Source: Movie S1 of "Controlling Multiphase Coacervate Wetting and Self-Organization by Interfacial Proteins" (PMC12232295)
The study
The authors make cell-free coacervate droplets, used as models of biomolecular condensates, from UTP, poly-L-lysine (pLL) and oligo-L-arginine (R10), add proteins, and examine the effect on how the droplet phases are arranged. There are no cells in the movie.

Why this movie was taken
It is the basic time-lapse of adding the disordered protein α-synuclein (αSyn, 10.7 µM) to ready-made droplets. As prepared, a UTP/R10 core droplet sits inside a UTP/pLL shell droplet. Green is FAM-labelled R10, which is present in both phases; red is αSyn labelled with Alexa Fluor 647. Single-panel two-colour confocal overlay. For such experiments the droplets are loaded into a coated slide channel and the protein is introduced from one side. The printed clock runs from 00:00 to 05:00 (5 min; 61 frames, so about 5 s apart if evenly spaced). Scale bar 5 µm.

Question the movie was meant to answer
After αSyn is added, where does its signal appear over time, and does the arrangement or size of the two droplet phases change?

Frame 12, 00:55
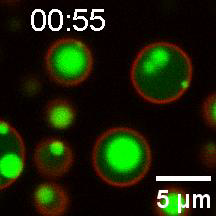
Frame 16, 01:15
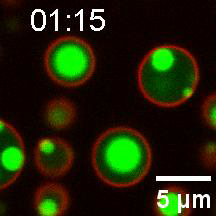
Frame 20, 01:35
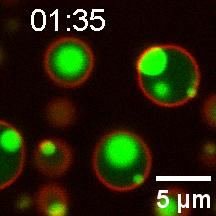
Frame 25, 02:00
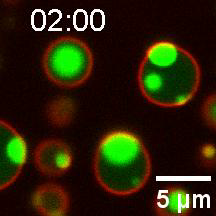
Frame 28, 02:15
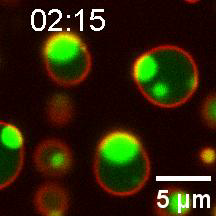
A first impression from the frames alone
Fusion may pass on the exposed state: a nested core gains a cap within 5 s of meeting an already exposed one. Seen: the fused droplet's core lies against the coated rim from about 01:00 with no clear cap. At 01:30 a small droplet arrives with αSyn along the outward face of its core. At 01:35 there is one larger core (about 2.0 to 2.5 µm, consistent with the two cores joining) with a broad cap and a bulge. The other core in the same shell, which did not merge, stays nested. Inference: the incoming core brought its own open core-water face, so the resident core never had to break its shell film. In a crowded population, a few early small exposed droplets could convert larger ones by fusion, faster than spontaneous breakout.

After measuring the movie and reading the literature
Droplet's core had a cap before fusion
One small droplet fuses with a larger one whose core then bulges, but that core already carried a bright protein cap in the two frames before contact, and two of three other cores broke out within about 15 seconds with no partner in view, so this event does not show that fusion passes on the exposed state.

What cannot be tested comes first: passing on exposure by fusion needs several matched fusions and 3D imaging. There is one such event here, and neither other movie gave a clear second case.

The fusion itself is real. A small droplet with αSyn along its core appears at 01:30, touching the larger droplet. At 01:35 there is one core, grown from about 2.1 to 2.6 µm, roughly as adding the volumes predicts. The bright arc is 72° wide, against 39° and 30° in the frames at 01:20 and 01:25, and the core protrudes 0.26 µm. The second core stays uncapped.

The claim that the resident core had no cap fails. In 2 of 2 frames just before contact it had one: peak red 1.74 and 1.42 times the rim, integrated red 1.60 and 1.49 times. The first of these frames was missing from the first reader's sheet. A second scan agrees. In 42 pre-onset frames of three other cores the same ratio never exceeded 1.20. Near-rim cores gave 0.90-0.93 earlier, so green bleed-through is unlikely.

Cores also emerge without a visible partner: 3 of 3 measured. The top-left went from flush to 0.47 µm out in one 5 s interval; the middle took about 15 s. The left took about 35 s, so speed alone does not settle the matter. Contacts outside the slice cannot be excluded.

Against my reading: no bulge preceded the fusion, the cap weakened between 01:20 and 01:25, and integrated cap signal rose afterwards to 1.88-2.00. Fusion may therefore have helped the last step. It is also untested whether the cap is an open core-water face or αSyn over a thin film; if it is a film, the reader's idea survives in weaker form.

The best-supported explanation is the paper's own: αSyn accumulates (signal rises through the movie) and shifts interfacial tensions until cores emerge, while like droplets also coalesce. Figure S1c places the core-shell rise between 60 and 120 s, around the 80 s cap seen here. Figure 1d shows this droplet uncapped at 60 s and capped at 135 s, skipping the event. Figure S5 shows rim-capped cores within 2 min at several doses.

The nearest opened paper is the source. Passages read there and in two related papers do not describe conversion by fusion, but the data do not require it. What is left is a single, untested hint that fusion widens an existing cap.

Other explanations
1. Fusion exposed a fully nested core (reader's idea). For: bulge and wider cap within 5 s; the unmerged core stayed nested. Against: cap in 2 of 2 preceding frames; 3 of 3 others convert without a visible partner. The unmerged core is smaller and not a matched control. About 10%; it stays possible if the early cap was αSyn over an intact film.
2. Fusion completed or widened a cap already forming. For: width 39/30° to 72°, protrusion to 0.26 µm, integrated red up. Against: the middle core reached 60° and 0.23 µm in about 15 s alone, and top-left 105° and 0.47 µm in 5 s. Compatible with the main explanation; about 50% that fusion contributed something.
3. The frame 17 cap came from an unseen out-of-focus contact. For: thin slice, moving droplets. Against: only background signal where the newcomer later appears (frames 14-18) and unchanged core diameter. About 7%.
4. Rolling or focus changes. These explain loss of the cap in frames 27, 33 and 35 and may explain the weaker cap in frame 18 or its absence in earlier frames; they cannot create the frame 17 cap.

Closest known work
Nearest: PMC12232295 (opened), the source paper. Same: αSyn-driven emergence of cores and coalescence of like droplets. Different: no passage read discusses an exposed core converting a nested one.
PMC6189964 (opened in passages): dewetting of double emulsions driven by contact-line tensions. Same geometry; no fusion trigger in the passages read.
PMC12716314 (opened in passages): fatty acids move multiphase coacervates from complete to partial wetting; fusion there measures relaxation only.
PMC6005886 (abstract only): transient coalescence builds compound droplets of immiscible oils; it does not expose a nested core.
Left as new: nothing established; only an untested hint that fusion widens a cap already present.

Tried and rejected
Green bleed-through as the source of the early cap. A neighbour already touching before frame 19. Display saturation as the whole explanation of the equal peak ratios: only 0-30% of cap positions are at the limit, but the integrated measure showed a real rise, so my earlier 'wider, not brighter' is withdrawn. My earlier 'core diameter unchanged' for the top-left droplet used a region that may cut off the core; with a fitted shell it is 2.77-2.88 µm in frames 23-26, 2.58 in 27 and 2.83 in 28. S2 as replication: a ring-red measure found no low-red cores (0 of 134, 154, 167 and 213 objects in four frames). The same measure does find known nested cores in S1 (16-46, against 189-208 for exposed ones), but S2 has other magnification and display scaling and small cores near red rims could score high, so this is supportive only. The earlier fusion of uncapped droplets (frames 11-12) gave no cap, but αSyn was lower, so it is no fair control.

